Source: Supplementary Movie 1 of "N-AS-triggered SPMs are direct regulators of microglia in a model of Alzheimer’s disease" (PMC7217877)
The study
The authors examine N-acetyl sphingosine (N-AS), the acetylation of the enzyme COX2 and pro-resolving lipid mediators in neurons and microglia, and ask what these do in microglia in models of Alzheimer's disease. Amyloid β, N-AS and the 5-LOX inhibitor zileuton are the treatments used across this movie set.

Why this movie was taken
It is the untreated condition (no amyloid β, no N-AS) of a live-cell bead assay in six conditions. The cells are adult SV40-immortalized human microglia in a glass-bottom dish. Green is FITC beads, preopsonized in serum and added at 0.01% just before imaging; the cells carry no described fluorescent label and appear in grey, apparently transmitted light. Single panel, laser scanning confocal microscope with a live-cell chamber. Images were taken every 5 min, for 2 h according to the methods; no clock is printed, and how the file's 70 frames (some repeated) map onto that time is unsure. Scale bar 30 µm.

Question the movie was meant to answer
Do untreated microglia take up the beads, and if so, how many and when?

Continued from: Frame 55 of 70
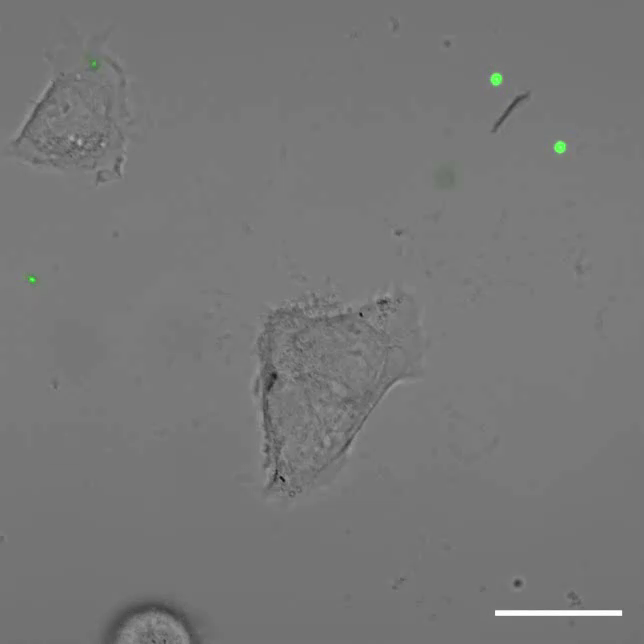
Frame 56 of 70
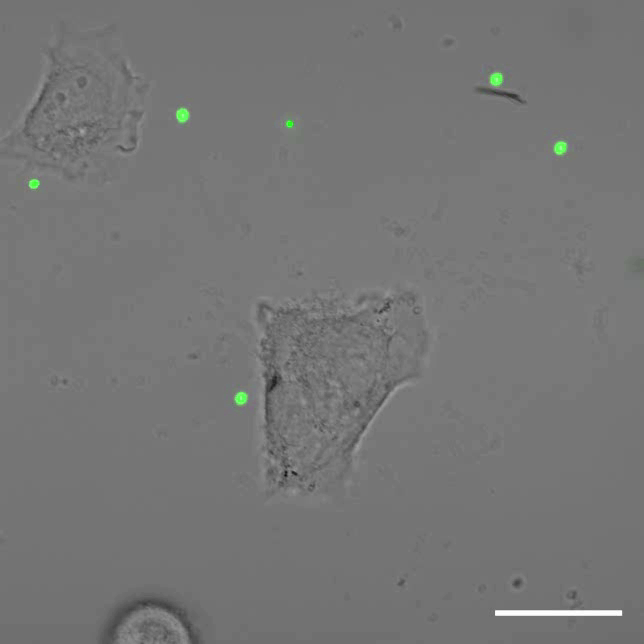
The upper neighbour keeps respreading in place, extending thin margins on several sides while its body hardly moves. Its flank facing the central microglia advances by about 4-5 µm, and the folded flap there becomes a curved ruffle, probably driven by branched actin. Two round, dark spots, probably nucleoli, become visible as the cell flattens, although a focus shift may contribute. Its bright rear compartments fade into a granular cluster, consistent with shrinking macropinosomes. The front sheet and its spikes are visible again, so their earlier fading was more likely a focus effect than withdrawal.

The bead at that front is gone with no FITC inside, so this possible capture also fails. New beads now lie just off the neighbour's rear margin and about 3-4 µm from the central microglia's flank; neither is enclosed. The central cell raises a small flap at the corner above that bead and spreads its lower margin slightly, but neither protrusion reaches the bead. The lower cell remains rounded.

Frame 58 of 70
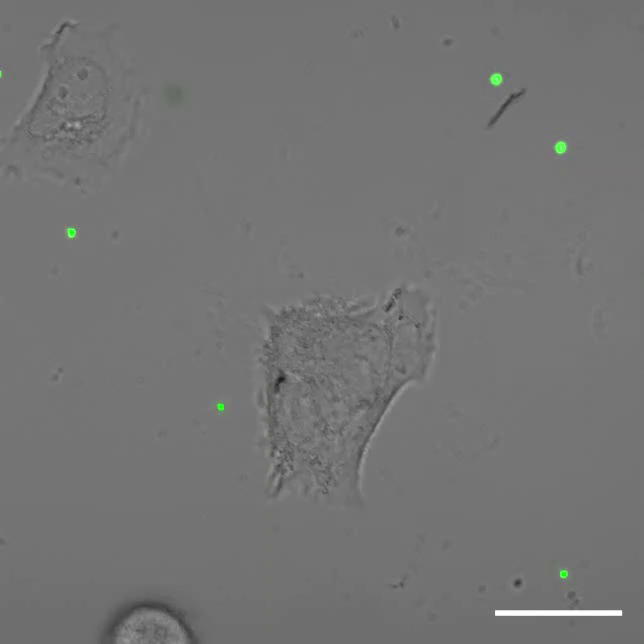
The upper neighbour flattens further in place, which strengthens the case that its crawl has given way to spreading. The curved ruffle on its flank subsides into a broad, thin margin, while a new dark ruffle forms at its far upper corner. A contour about 13 µm wide now surrounds the two dark spots, supporting their reading as nucleoli within a nucleus, although focus may add to the clarity. The bright compartments lie close beside this nucleus, consistent with endocytic vesicles moving inward, and carry no FITC.

The central microglia advances its shoulder sheet by about 2 µm and withdraws the small flap on the opposite side. The concave edge shifts a few micrometres in the sheet's direction and ends in a sharper lower corner, probably as contractile actin bundles pull between adhesions.

The beads near both cells are displaced or replaced: the nearest now lie roughly 9-10 µm from each margin. Neither cell follows them, and the lower cell remains rounded.

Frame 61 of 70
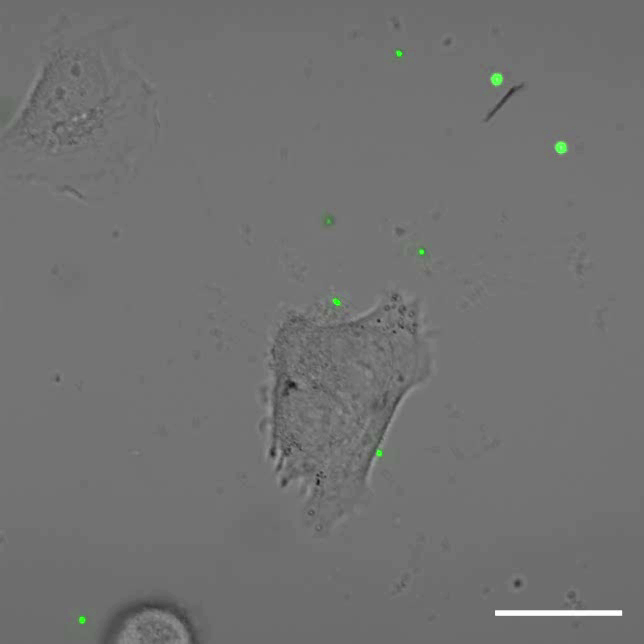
The central microglia shifts protrusion back to its lower end and now touches two beads at once, its best opportunity for capture so far. A thin lobe starts there and then lengthens to about 8 µm beyond the old margin, while the neighbouring corner draws in, leaving short spikes. Dark granules and small round vesicles extend into the lobe, so cytoplasm probably follows the actin-driven front. The shoulder stops advancing, and round, FITC-negative granules become conspicuous in its upper corner.

One bead sits on the upper fringe and another on the taut concave edge, but neither has a visible cup. The upper bead looks elongated, perhaps because it moved during the scan, which argues against firm tethering. Persistence will again decide.

The upper neighbour keeps spreading: its thin margin advances roughly 4 µm toward the central cell and carries a new small ruffle, while the ruffle at its far corner disappears. The lower cell stays rounded.

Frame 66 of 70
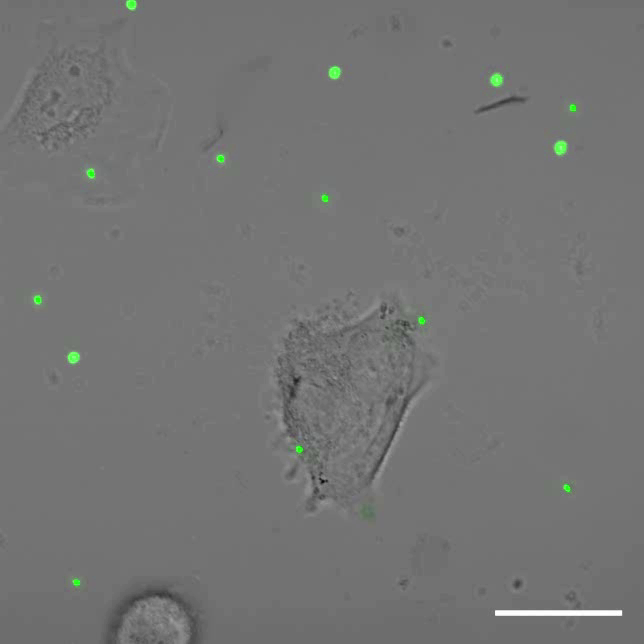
The central microglia fails to keep either of its two simultaneous contacts: both beads are gone by the next distinct image, with no FITC inside. It then withdraws the lower end it had just extended. The spiky corner on the side facing away from the shoulder draws in by several micrometres, leaving a slanted, concave flank, and the lobe tip then shortens by about 5 µm, probably as young adhesions yield to actomyosin tension. The opposite concave edge stays taut, now with a dark parallel band that may be a membrane fold or contractile bundle.

More beads are in focus, giving this cell new encounters. One overlaps the withdrawn flank, another sits at the shoulder tip, and a dim FITC haze overlies the shoulder granules. Each appears in only one distinct image and lacks a cup; the haze is probably an out-of-focus bead.

The neighbour's thin margin advances another 3-4 µm, and a bead overlies its sheet, perhaps in passing. The lower cell remains rounded without a furrow.

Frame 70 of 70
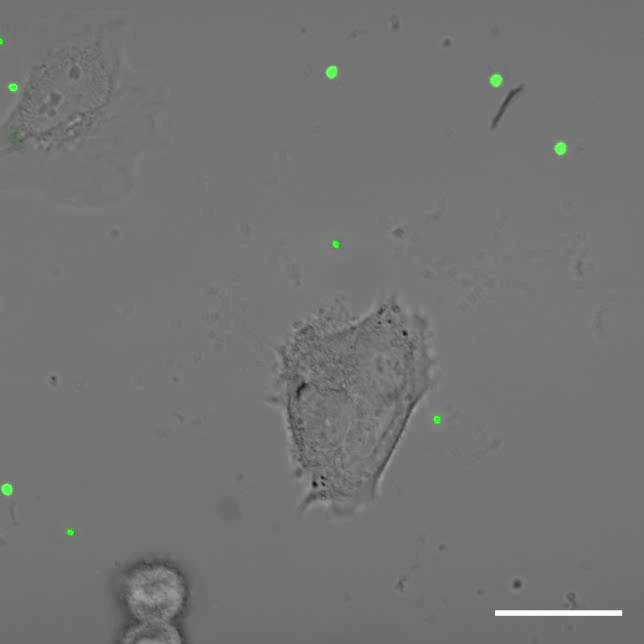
The lower cell is dividing, a better explanation for its long rounded phase than partial detachment. It first elongates and narrows from about 18 to 14 µm; by the next distinct image, a deep waist separates two rounded lobes, the lower cut off by the field edge. This fits anaphase elongation followed by cytokinesis, in which an actomyosin ring, known from other animal cells, tightens between separating chromosome sets. A second rounded cell is less likely because elongation came first. Neither spindle nor final separation is visible.

The central microglia keeps none of its latest contacts: both beads and the haze disappear without leaving FITC inside. Its shoulder bulges into a smooth flap, then turns ragged, and a new bead lies about 6 µm off its concave edge. The neighbour loses the bead over its sheet; another bead and a diffuse signal at its opposite margin are unresolved.

The movie therefore ends with no convincing uptake in these few untreated cells, despite active protrusion, crawling and repeated contacts. Whether binding or too few lasting encounters limits them cannot be told here.

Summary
Untreated microglia explore through cycles of actin-driven protrusion, adhesion and contractile retraction, but no visible bead contact becomes phagocytosis here. Serum ligands should engage Fc and complement receptors, which promote uptake of opsonized targets such as myelin (PMC6477030). The file holds 42 distinct images. At the stated 5-min interval they span about 3.4 h; if the assay lasted 2 h, images are about 3 min apart, so both times are given.

The upper neighbour collapses an arm by frame 8, shows a broad sheet at frame 11 (~30 or ~18 min) and keeps remodelling it. By frame 46 (~135 or ~79 min) it releases its rear, crawls until about frame 53 and respreads from frame 55. The central cell repeatedly fills its shoulder protrusion while its opposite side yields; its centre moves about 9 µm by frame 28 and 26 µm by frame 70, so small steps add up to slow migration. Loose beads repeatedly touch or overlie cells, then disappear. The lower cell is partly rounded from about frame 16, loses its last spikes at frame 31 and shows a cleavage waist at frame 70.

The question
No convincing uptake was seen: I count zero internalized beads, so no uptake time can be given. The movie answers the question partly. Beads at two leading corners (frame 16) are gone by the next distinct image, as are both contacts of frame 61. The longest association is at the central cell's shoulder, where what may be one bead lingers for three images (frames 35-38) and has left by frame 40. At frame 70 the central cell contains no FITC bead, while signals at the neighbour's margin remain unresolved. Lasting retention would have been noticed: beads stuck to the glass persist here, and in the paper's N-AS movie two beads stay on or in one cell for 30-40 images and move with it. Only one cell is fully in view, and minutes between images in one focal plane could miss brief binding or an internalized bead leaving focus. The result describes these cells, not the untreated population; one cell per condition cannot show whether N-AS or amyloid β changes uptake.

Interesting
1. The lower cell stays smooth and round from frame 31 until its waist appears at frame 70, about 115 min at 5-min intervals or 67 min for a 2-h run. Division is likely; a prolonged mitosis is less certain, because rounding may precede mitotic entry and the time base is unsure. SV40 large T antigen, if expressed, might contribute, but this is a guess. DNA and tubulin dyes, compared with primary microglia, would test this.

2. The neighbour's bright compartments become prominent after ruffling (frames 40-46), then shrink and cluster near the nucleus (frames 53-58). Macropinocytosis is plausible, with moderate confidence, since macropinosomes in macrophages form from closing ruffles and shrink as they lose ions and water (PMC9630563); it would mean that fluid uptake continues without bead capture. Fluorescent dextran, with and without EIPA, would test it.

3. Contacts are brief even on active, migrating cells. Weak receptor engagement or bead motion could limit capture: loose beads usually shift by tens of micrometres between images. I am confident that no lasting hold was seen, but not of the cause. Faster z-stacks, settled beads and IgG- or complement-only coatings with receptor block would separate these explanations.

